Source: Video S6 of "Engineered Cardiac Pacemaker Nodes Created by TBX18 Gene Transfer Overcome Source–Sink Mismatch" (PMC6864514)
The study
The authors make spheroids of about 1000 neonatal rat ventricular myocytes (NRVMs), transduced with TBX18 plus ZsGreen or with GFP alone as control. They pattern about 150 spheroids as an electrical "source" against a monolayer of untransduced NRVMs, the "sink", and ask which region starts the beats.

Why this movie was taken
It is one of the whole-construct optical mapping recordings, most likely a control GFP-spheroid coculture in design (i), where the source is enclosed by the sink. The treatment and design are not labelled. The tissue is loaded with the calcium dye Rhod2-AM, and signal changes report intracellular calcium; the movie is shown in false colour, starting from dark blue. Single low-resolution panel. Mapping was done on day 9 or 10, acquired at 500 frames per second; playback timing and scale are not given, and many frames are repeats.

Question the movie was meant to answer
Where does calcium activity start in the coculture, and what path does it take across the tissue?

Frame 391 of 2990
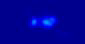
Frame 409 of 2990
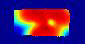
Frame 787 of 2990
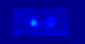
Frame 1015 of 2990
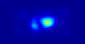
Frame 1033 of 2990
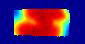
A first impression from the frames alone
Beat leadership passes between two sites, but their lead and lag do not follow rate in order. Frames: the central patch starts beats at 391, 1015 and 2017. Two cores are present at 1549. The second site starts beats at 2443 and 2839. By the notes' timings, the second site lags the centre by about 12, 3, 2 and 9 movie frames in beats one to four, then leads by about 13 and 5. Onset intervals shorten steadily over the same beats, yet the delay goes short, long, then reverses. Inference: a simple rate-dependent shift of one origin should be more orderly. Two weakly coupled pacemaker groups with wandering relative phase would give this mixture of near-synchrony, following and takeover. Each fast enough group pre-empts the other, so the sheet sees one beat. The background predicts one driving source, not two rivals inside it.

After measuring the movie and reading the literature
Two starting points trade the lead between beats
In one six-second recording of a lab-built heart pacemaker, the first four beats start at a central spot and the last two at a second spot about 3 mm away, an ordinary kind of pacemaker switching that a single activation map does not show.

First, what is missing. The claim of two weakly coupled rivals needs free-running rates after uncoupling, a spheroid overlay and many beats. None is available, so the cause is untested.

The handover itself is visible. I timed the calcium upstroke at every pixel in all six beats of one construct. A central site leads 4 of 6 beats and a second site, about 2.8 mm away on the nominal scale, leads the last 2. Delays of +11, +3, +2, +7, -14 and -5 frames reproduce the first reader's, and the leader holds over thresholds and small window shifts in 5 of 6 beats; beat 3 is a tie within error.

Do both sites fire on their own? I asked how much later the wave is along the best path between them. Beat 2 has a clear barrier, with every setting and noise draw agreeing. Beat 3 is borderline. The other 4 of 6 have none, so there the trailing site could simply be reached by conduction. The non-monotonic delays therefore need no drifting phase in most beats: long delays are conduction times and short ones are near-ties.

The rate argument is inconclusive. Beats speed up from about 48 to 74 per minute and the second site takes over only in the fastest two; rho is 0.60, p 0.28, n=5. Weak coupling is also doubtful: the paper shows reduced Cx43 and asynchronous TBX18 spheroid cells, but coculture with ventricular cells reduces asynchrony and three-dimensional TBX18 cultures do not conduct slower than GFP ones. The second site lies at the border of the expected source, so it may not be spheroid tissue. Two foci with first-to-fire capture remains my best reading, at about 75%.

By the file list the movie is s007, probably the embedded TBX18 construct. Fig 5c(i) matches beat 1 at r 0.97 on hand-read values and does not match beats 5 and 6 in that orientation, although the Methods describe averaging. The passages read mention no second leader. The figure probably shows one of the patterns.

A comparable switch appears in 0 of 4 other movies, none of the same design and treatment.

Switching origins are known. PMC9541716 describes frequent unpredictable switching in ventricular cultures and explains it by entrainment and takeover; PMC4452796 maps several leading sites in rat sheets. What remains new is one example, six beats and one takeover, in a probable engineered pacemaker construct.

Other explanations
1. Rate-related shift of leadership plus jitter. For: S leads only in the last two, fastest beats; rho 0.60. Against: delay is not monotonic (1.9 then 7.1 frames). Not excluded at n=5; about 45% that rate or a shared influence contributes, compatible with two foci.
2. A single moving origin, or a hidden common origin with changing exits. For: 4 of 6 beats have zero barrier. Against: beat 2 has two separate early sites; S leads C by 13.7 frames in beat 5. A deeper origin in 3D spheroids cannot be seen; about 20%.
3. Artefact of compression, colour scale or sampling. Against: leader sign holds in 5 of 6 beats over all settings. Beat 3's sign and the beat 2 versus 3 difference are within error. About 3% for the takeover.
4. Re-entry. Against: focal onset after long quiet diastole in all 6 beats. About 2%.

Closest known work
Nearest: PMC9541716 (opened, passages): murine ventricular cultures; origin switches frequently and unpredictably, explained by mutual entrainment with takeover when one region slows. Same phenomenon and same explanation. Differs: edge foci, no engineered source.
PMC4452796 (opened, passages): calcium maps of NRVM sheets, 1.3 leading sites on glass and 2.8 on PDMS in 30 s; less coupling suggested to favour more sites. Differs: no spheroid source, no pairwise delays in the passages read.
PMC7770336 (opened, passages): two competing pacemakers in rat and human right atrium, ordered by rate. Differs: native tissue.
PMC5877903 (opened, passages): model of scattered pacemaker clusters, foci usually near borders. Simulation.
PMC13134431 (opening of abstract only): review of mutually entrained oscillators.
Left as new: only that one probable TBX18 embedded construct does this, and that its published map probably shows one of the patterns.

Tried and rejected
Six-frame repeats: predicted-identical frames differ as much as others. Fig 5c as a six-beat average: poorer fit than beat 1. Conduction in all six beats: rejected by beat 2 only; beat 3 borderline, 4 of 6 compatible. My earlier statement that beats 2 and 3 equally show two origins was too strong and is narrowed. Beat 6's plateau was read as intermediate; the barrier test gives 0, so it counts as compatible with conduction. Orderly rate law: neither fitted nor refuted at n=5. Beat 4 start at frame 1991 was single-pixel noise, replaced by ROI timing. Cross-movie runs that returned nothing or stopped were repeated.

